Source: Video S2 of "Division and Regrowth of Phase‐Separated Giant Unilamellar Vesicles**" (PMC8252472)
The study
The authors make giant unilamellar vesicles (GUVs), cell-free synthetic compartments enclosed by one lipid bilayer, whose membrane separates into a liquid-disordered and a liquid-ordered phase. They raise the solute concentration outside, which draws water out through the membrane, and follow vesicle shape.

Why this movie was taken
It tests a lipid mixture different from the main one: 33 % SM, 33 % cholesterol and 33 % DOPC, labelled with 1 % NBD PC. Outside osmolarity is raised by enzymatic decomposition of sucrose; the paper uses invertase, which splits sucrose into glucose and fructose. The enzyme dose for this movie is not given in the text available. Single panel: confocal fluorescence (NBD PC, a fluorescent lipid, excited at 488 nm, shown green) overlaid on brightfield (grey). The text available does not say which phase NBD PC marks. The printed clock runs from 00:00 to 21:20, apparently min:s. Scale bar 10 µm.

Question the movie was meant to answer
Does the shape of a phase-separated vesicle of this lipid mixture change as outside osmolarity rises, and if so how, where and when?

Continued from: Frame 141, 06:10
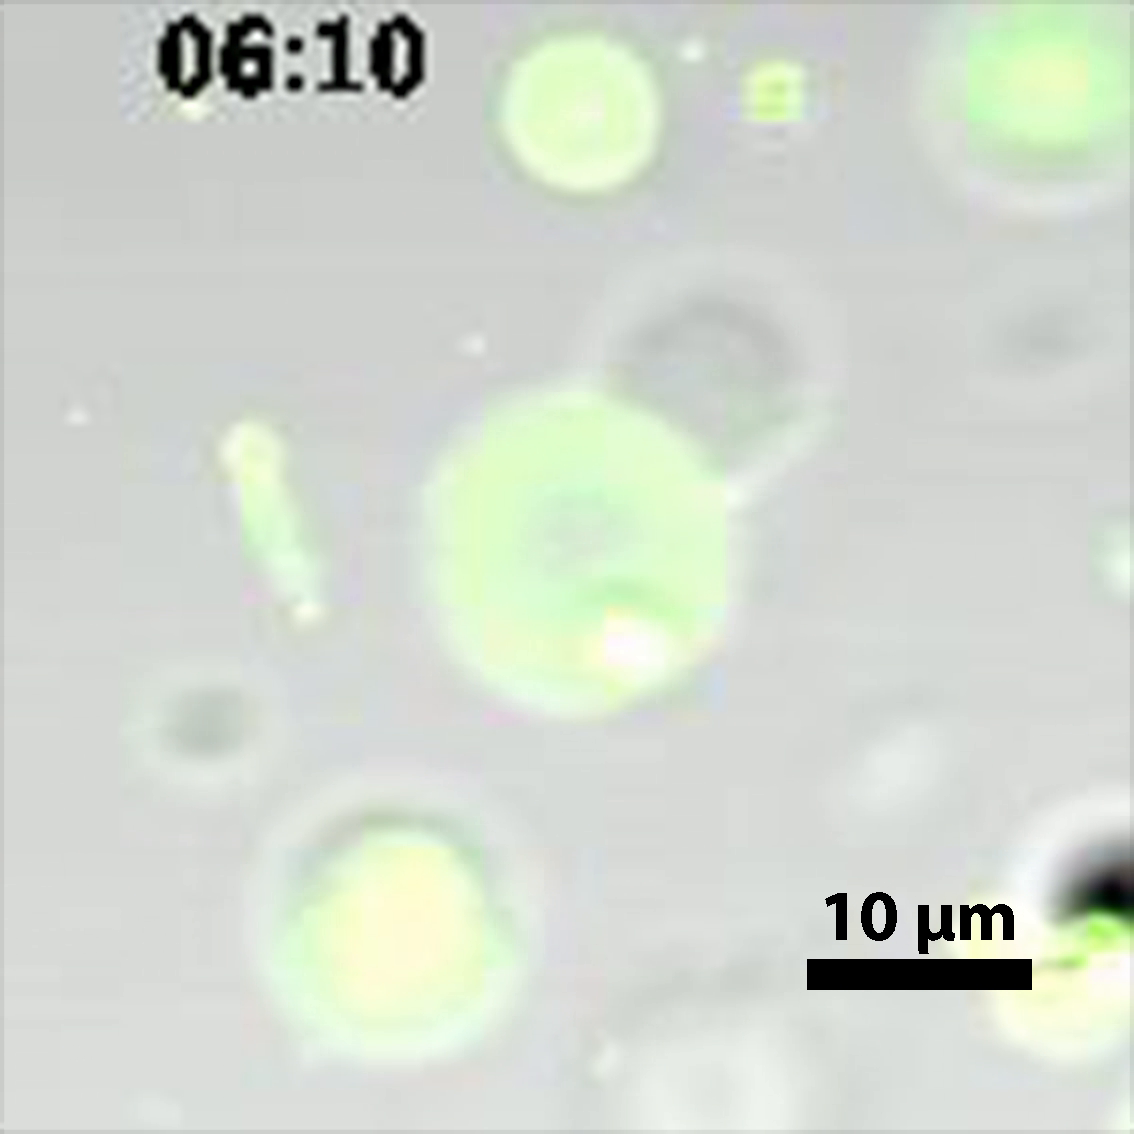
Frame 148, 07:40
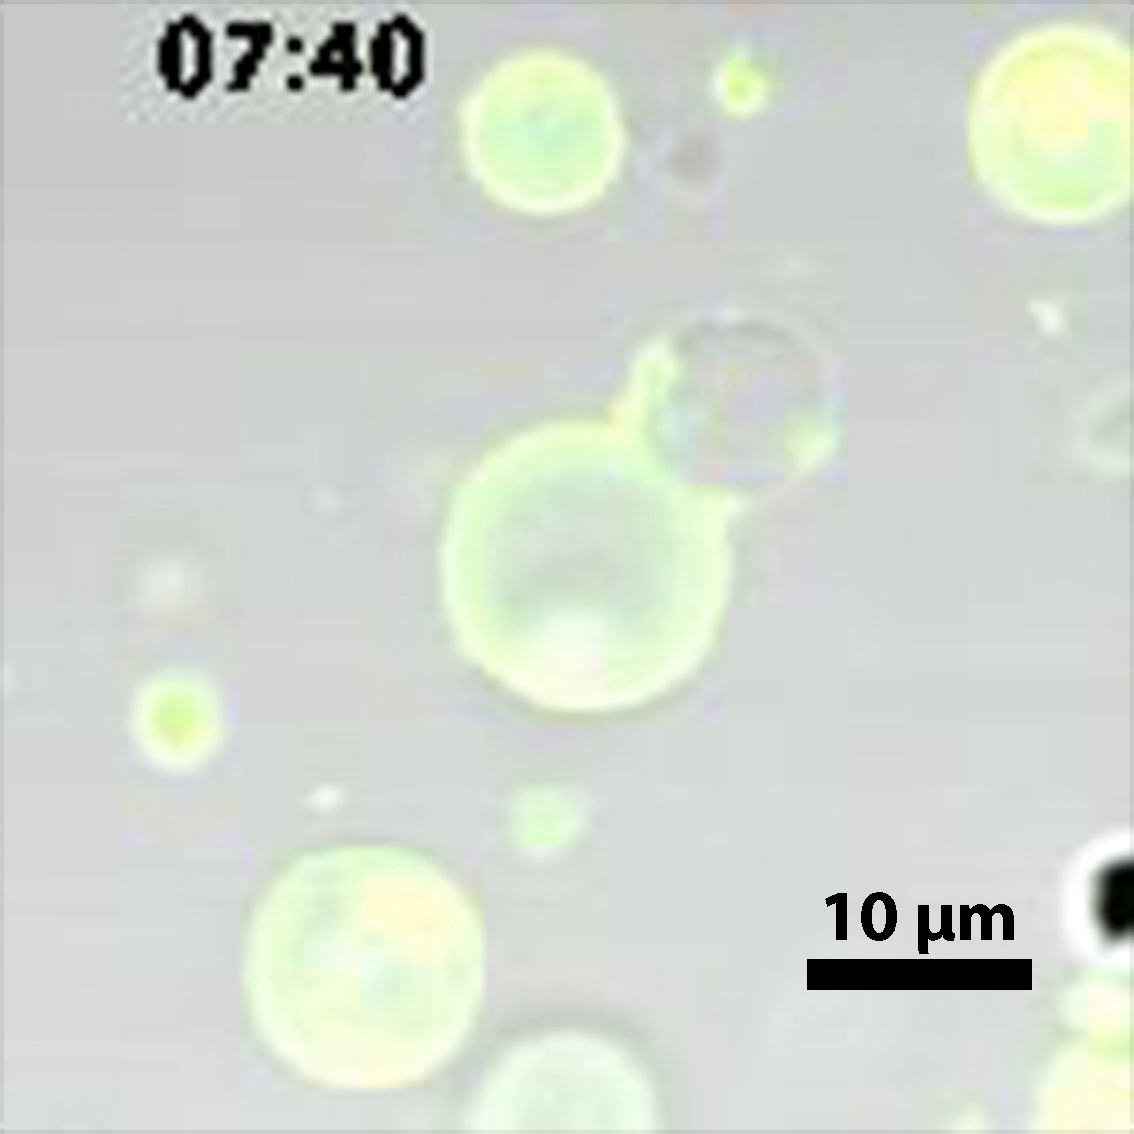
The vesicle stays divided into two joined compartments, and labelled membrane now forms a finger at their junction. From 06:30 an NBD PC-rich process runs from the body onto the flank of the NBD PC-poor bud. It persists and resolves at 07:40 as a stalk about 4 µm long that seems continuous with the body. It could be a tubule storing area freed by water loss, but labelled clumps sat near this junction from the start, so older attached membrane turning into focus is equally plausible.

At 07:40 the body shows a sharp labelled rim around a dimmer interior, as expected near its equator, and spans about 13 µm, slightly less than at the start. That would fit a small volume loss, but the rim was overexposed at the start and a slightly different plane could give the same difference. The bud stays round at about 8 µm. Where it meets the body, the labelled rim is not simply missing, as it would be across a wide open neck cut in this plane. A dimmer labelled wall, pressed inward by nearly 1 µm, follows the bud's curve. The real neck may therefore be narrower than the contact, or lie outside this plane. The small bright vesicle shifts around the body, consistent with loose adhesion or the pair turning.

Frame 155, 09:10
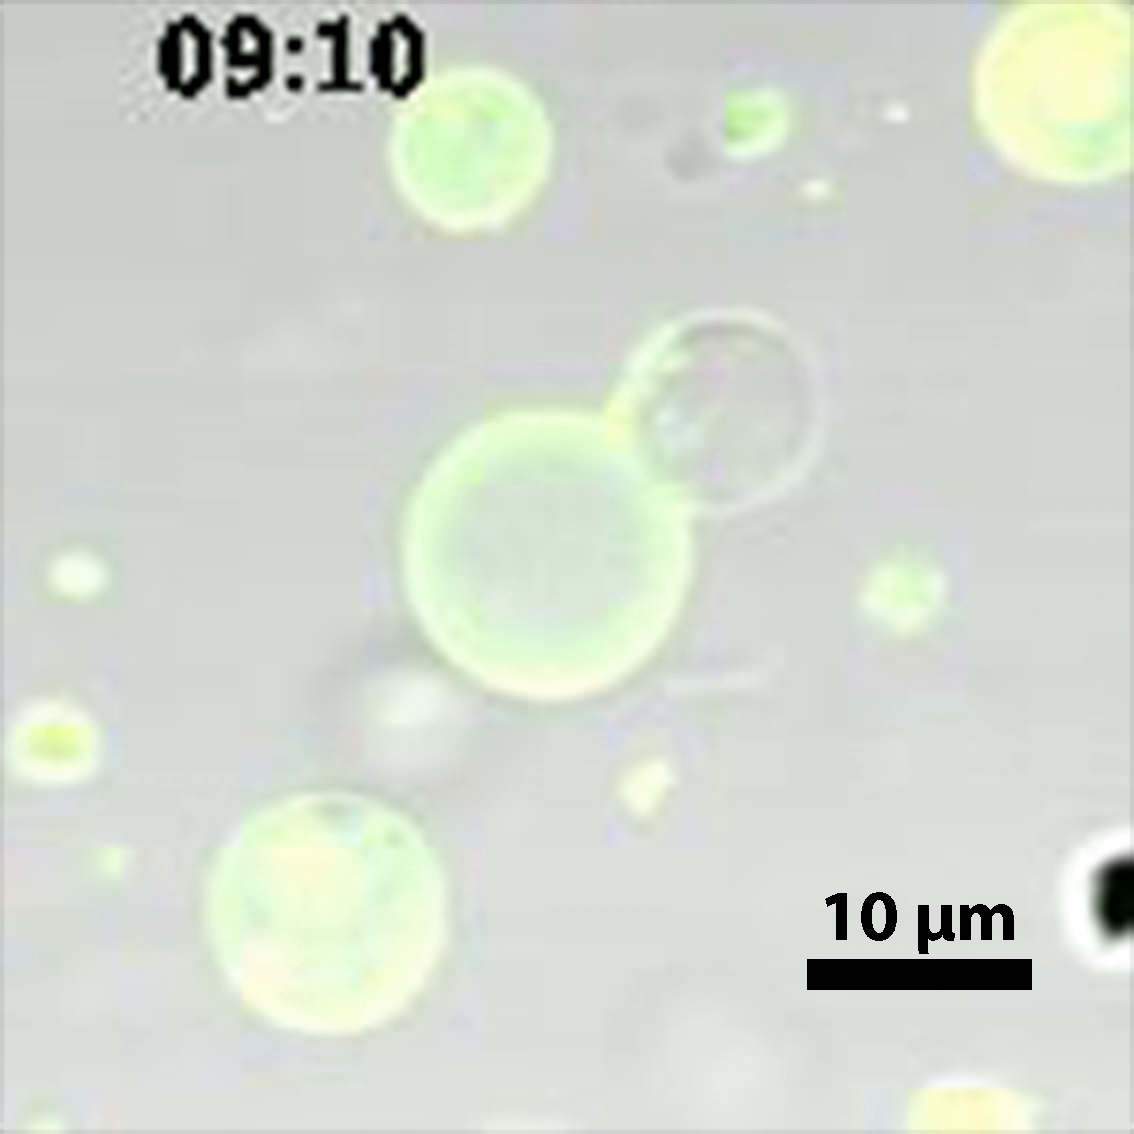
The vesicle keeps both compartments joined without measurable shrinkage. With its rim sharp, the NBD PC-rich body stays near 13 µm wide, and its centre remains about 10 µm from that of the NBD PC-poor bud. Their contact is a few micrometres broad, but a labelled wall lines most of it, still pressed slightly into the body. The contact may therefore be mostly two membranes lying against each other, with a narrower neck somewhere within it, though tilt could also project labelled membrane across a wider opening. Any water loss since 07:40 is too small to resolve.

The labelled finger changes instead. It projects from the junction until about 08:20, then appears as a beaded strip against the bud's flank by 08:40, and remains there at 09:10. Flexible membrane may be folding onto the bud, but rotation could give the same view. The strip does not lengthen clearly, so nothing here shows it storing newly freed area. The labelled patch on the bud's far rim disappears from view by 09:10, probably turning out of the plane or detaching.

The small bright object over the body moves clear of it by 08:40, so it was loosely adhering at most, and may only have been passing by.

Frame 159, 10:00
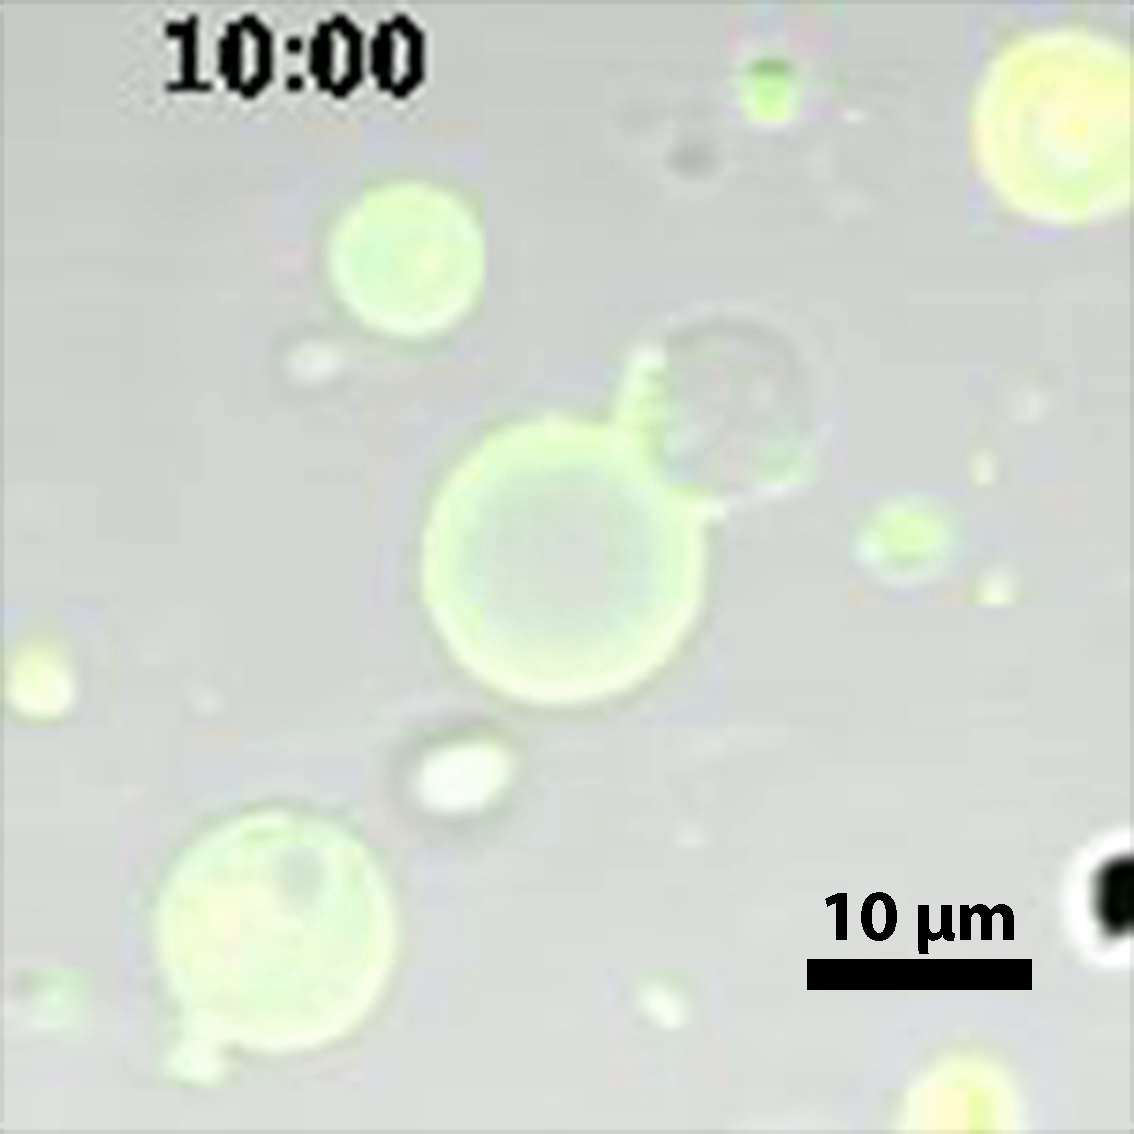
The vesicle still holds its partly budded shape: the NBD PC-rich body stays near 13 µm wide and its centre about 10 µm from that of the bud. The body's labelled face remains pressed in against the bud over several micrometres, so the contact has not visibly changed. How much of it is open neck cannot be told, and water loss remains too small to resolve.

The labelled strip reappears as a finger at the junction, its tip showing by 09:30, and stands straight by 09:40. It is still about 4 µm long, so the same membrane probably swung outward or turned, without storing measurable new area. A short labelled knob now marks the opposite edge of the junction. The two could be separate tags or sections through a fold around the bud's base. A patch also returns to the bud's far rim, favouring rotation over detachment, though it could be another patch.

A neighbouring vesicle shows a small labelled protrusion from 09:20, which enlarges by 09:40. Water loss could supply that membrane, but an adhering vesicle turning into view is equally plausible.

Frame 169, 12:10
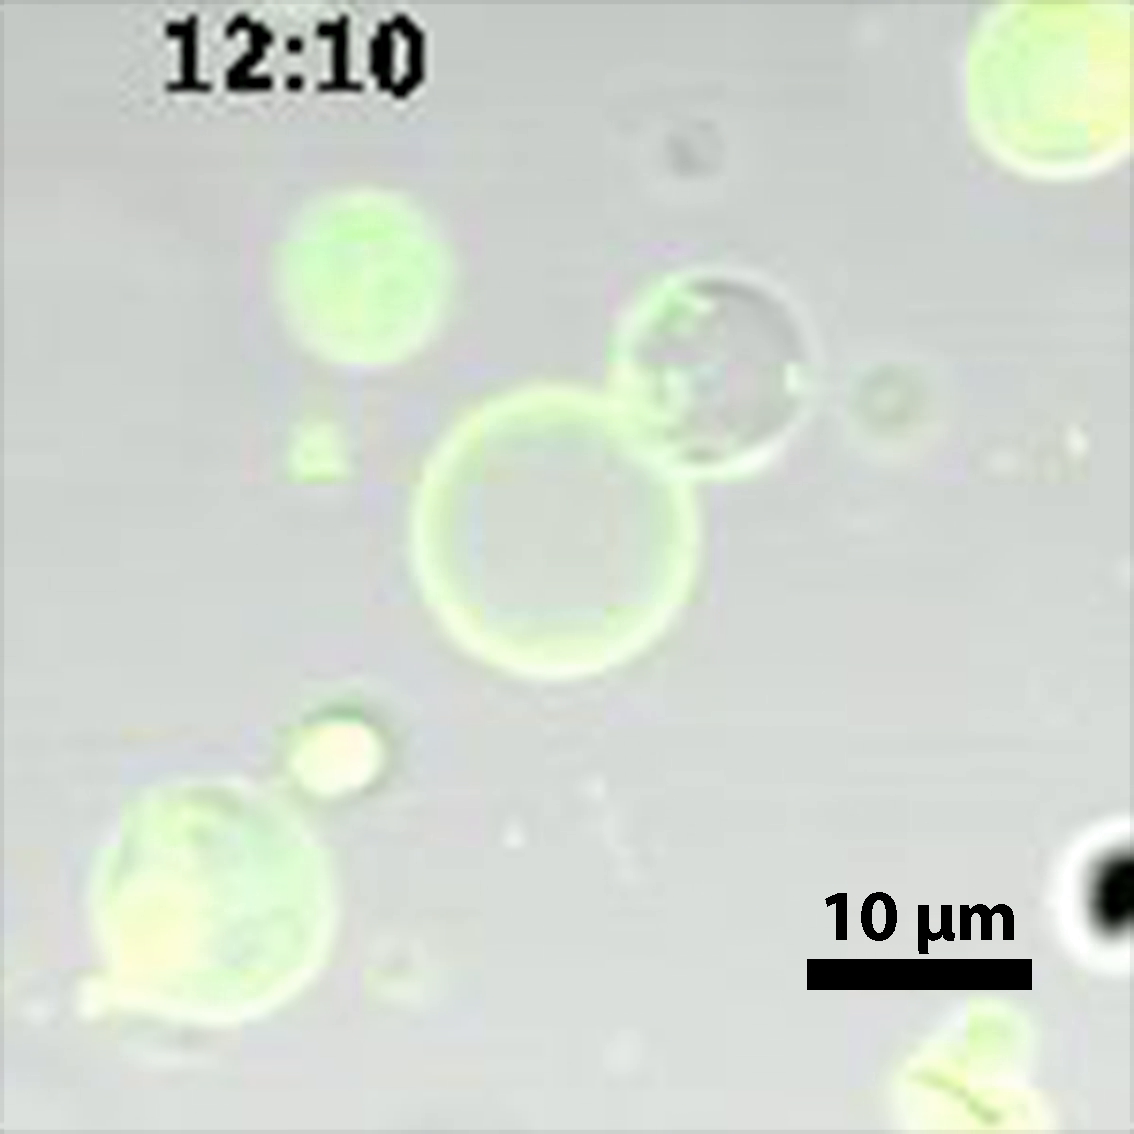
The vesicle stays joined after 12 minutes with no measurable volume loss, but its junction has become less compressed. The NBD PC-rich body is still near 13 µm wide, and its labelled face toward the bud, pressed in by about 1 µm at 10:00, now lies close to the circle of the rest of the rim. The bud's far edge also stands slightly farther out, about 14.4 µm from the body's centre. This small change fits a boundary that is slowly contracting and letting each compartment round up, although a turn of the pair could give part of it. The bud comes into sharp focus at 12:10 as an almost complete circle 8–9 µm across, depending on which edge is followed, so there is no sign that it has changed size.

The labelled finger curves along the bud's flank from 10:20 to 11:00, and at 11:00 a second labelled strip runs along the opposite flank, so the bud sits in what looks like a labelled cup. By 11:30 the finger looks segmented, and it gives way to scattered patches over the bud's body-facing side. A freely swinging finger is therefore less likely than a section through labelled membrane wrapping the bud's base, or small NBD PC-rich domains lying on it. Refocusing or rotation could explain the apparent break-up, so fragmentation is not established.

A neighbouring vesicle also keeps its 11 µm width.

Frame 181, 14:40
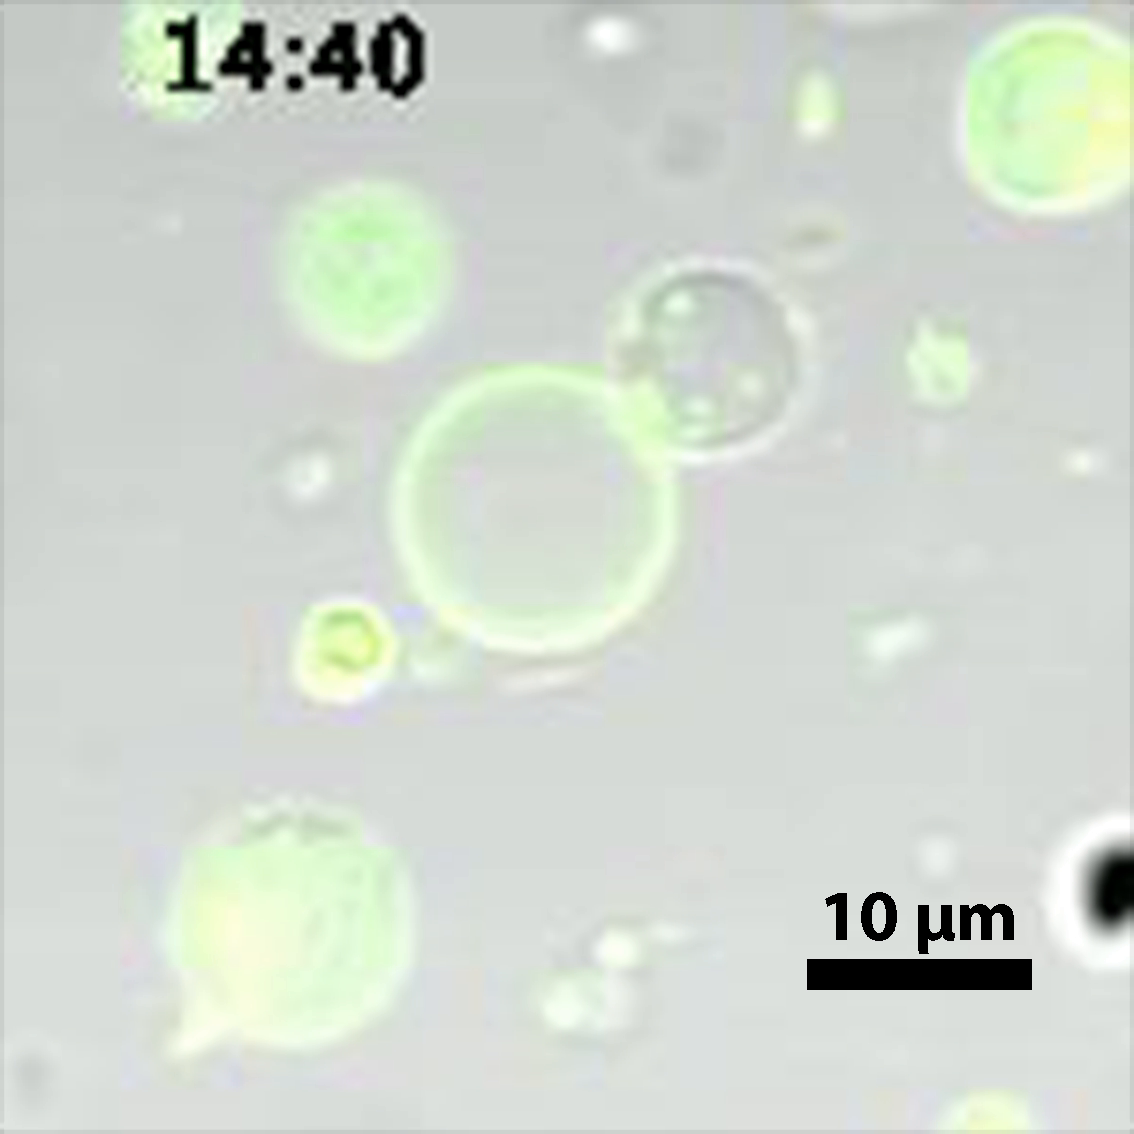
The vesicle holds its partly budded shape past 14 minutes. The NBD PC-rich body stays near 13 µm wide and the bud near 9 µm, with their centres a little over 10 µm apart. The contact may be slightly narrower, but the difference is within measuring error, so any water loss is still not tightening the neck detectably.

The bud's labelled patches are clearer. The finger does not return, and by 14:40 several separate, roundish spots about 1 µm across lie over the bud's face. Small NBD PC-rich domains within the NBD PC-poor membrane would look like this, since line tension rounds each one, but small vesicles adhering to or enclosed by the bud would too. Their changing arrangement suggests movement or rotation.

A neighbouring vesicle, still about 11 µm wide, shows its existing protrusion as a tapered tail, with an NBD PC-poor patch at the opposite pole from 13:50. It drifts meanwhile, so rotation could reveal both without any osmotic remodelling.

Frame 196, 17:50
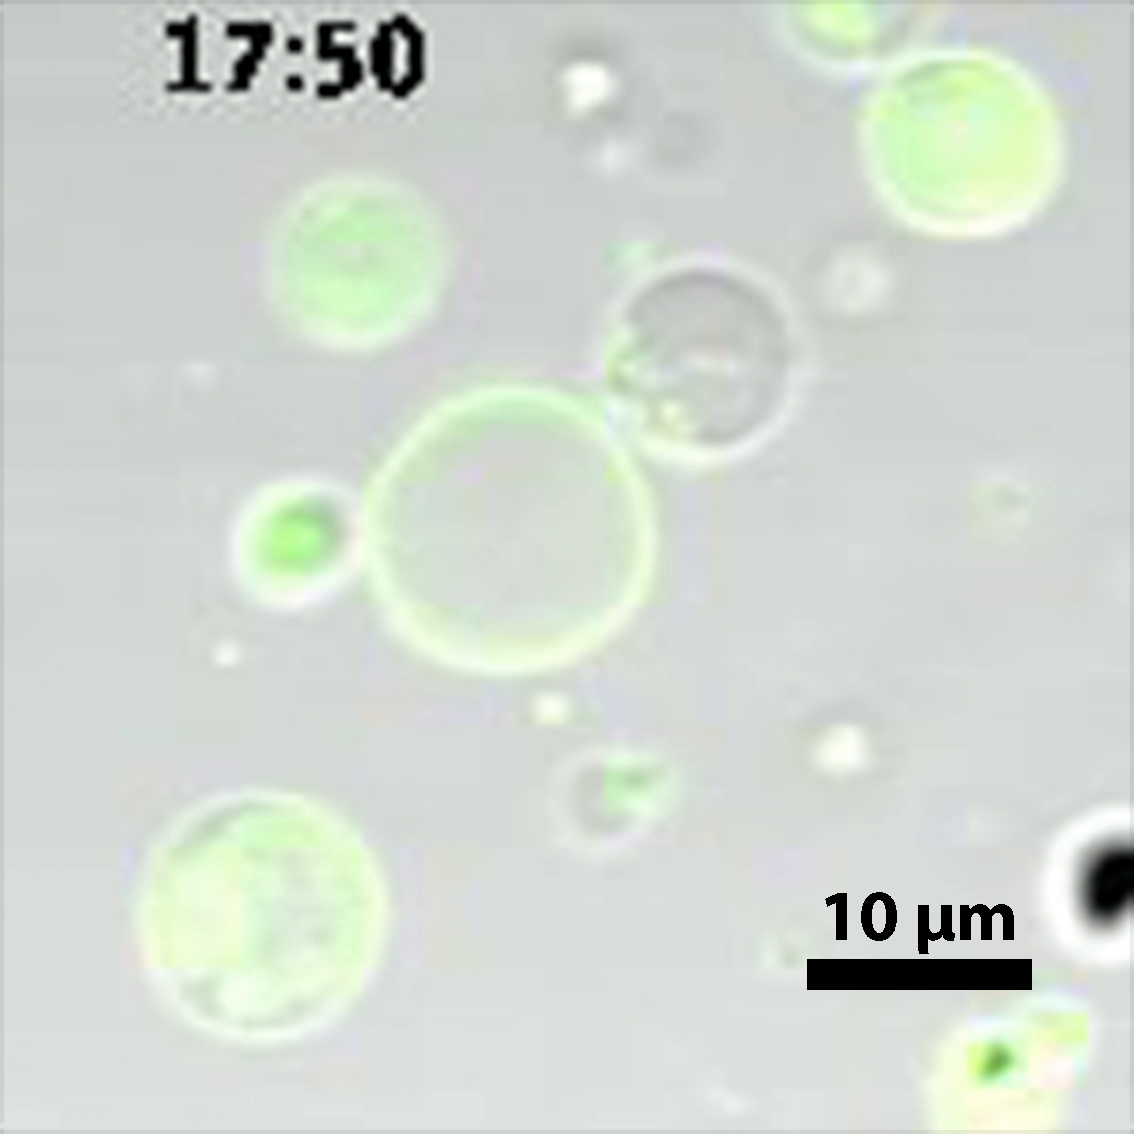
The vesicle's junction looks tighter, and in the last frame the bud and the NBD PC-rich body resemble two spheres touching at a point. The approach to this is gradual. The bright labelled patch at the contact fades after about 15:30, the body's rim facing the bud becomes nearly as strong as the rest of the rim by 16:00–17:10, and the centres edge from about 10 to 10.5 µm apart. Line tension shrinking the domain boundary as water loss frees membrane fits this, but the body stays about 13 µm wide, so the loss is not resolved.

The spacing of about 11.5 µm at 17:50, roughly the sum of the two radii, is a larger step, but it is seen in only one frame. Overlap cannot produce it, since tilt shortens the projected spacing, but earlier tilt could make it look sudden, and one frame does not show that it lasts. Whether a thin neck remains or fission has occurred cannot be told.

The bud's labelled spots gather on its body-facing side, through movement or rotation. A small NBD PC-rich vesicle drifts in to abut the body's far side; it did not bud from it. The neighbour's tail swings round and leaves view while its width stays about 11 µm, which favours rotation.

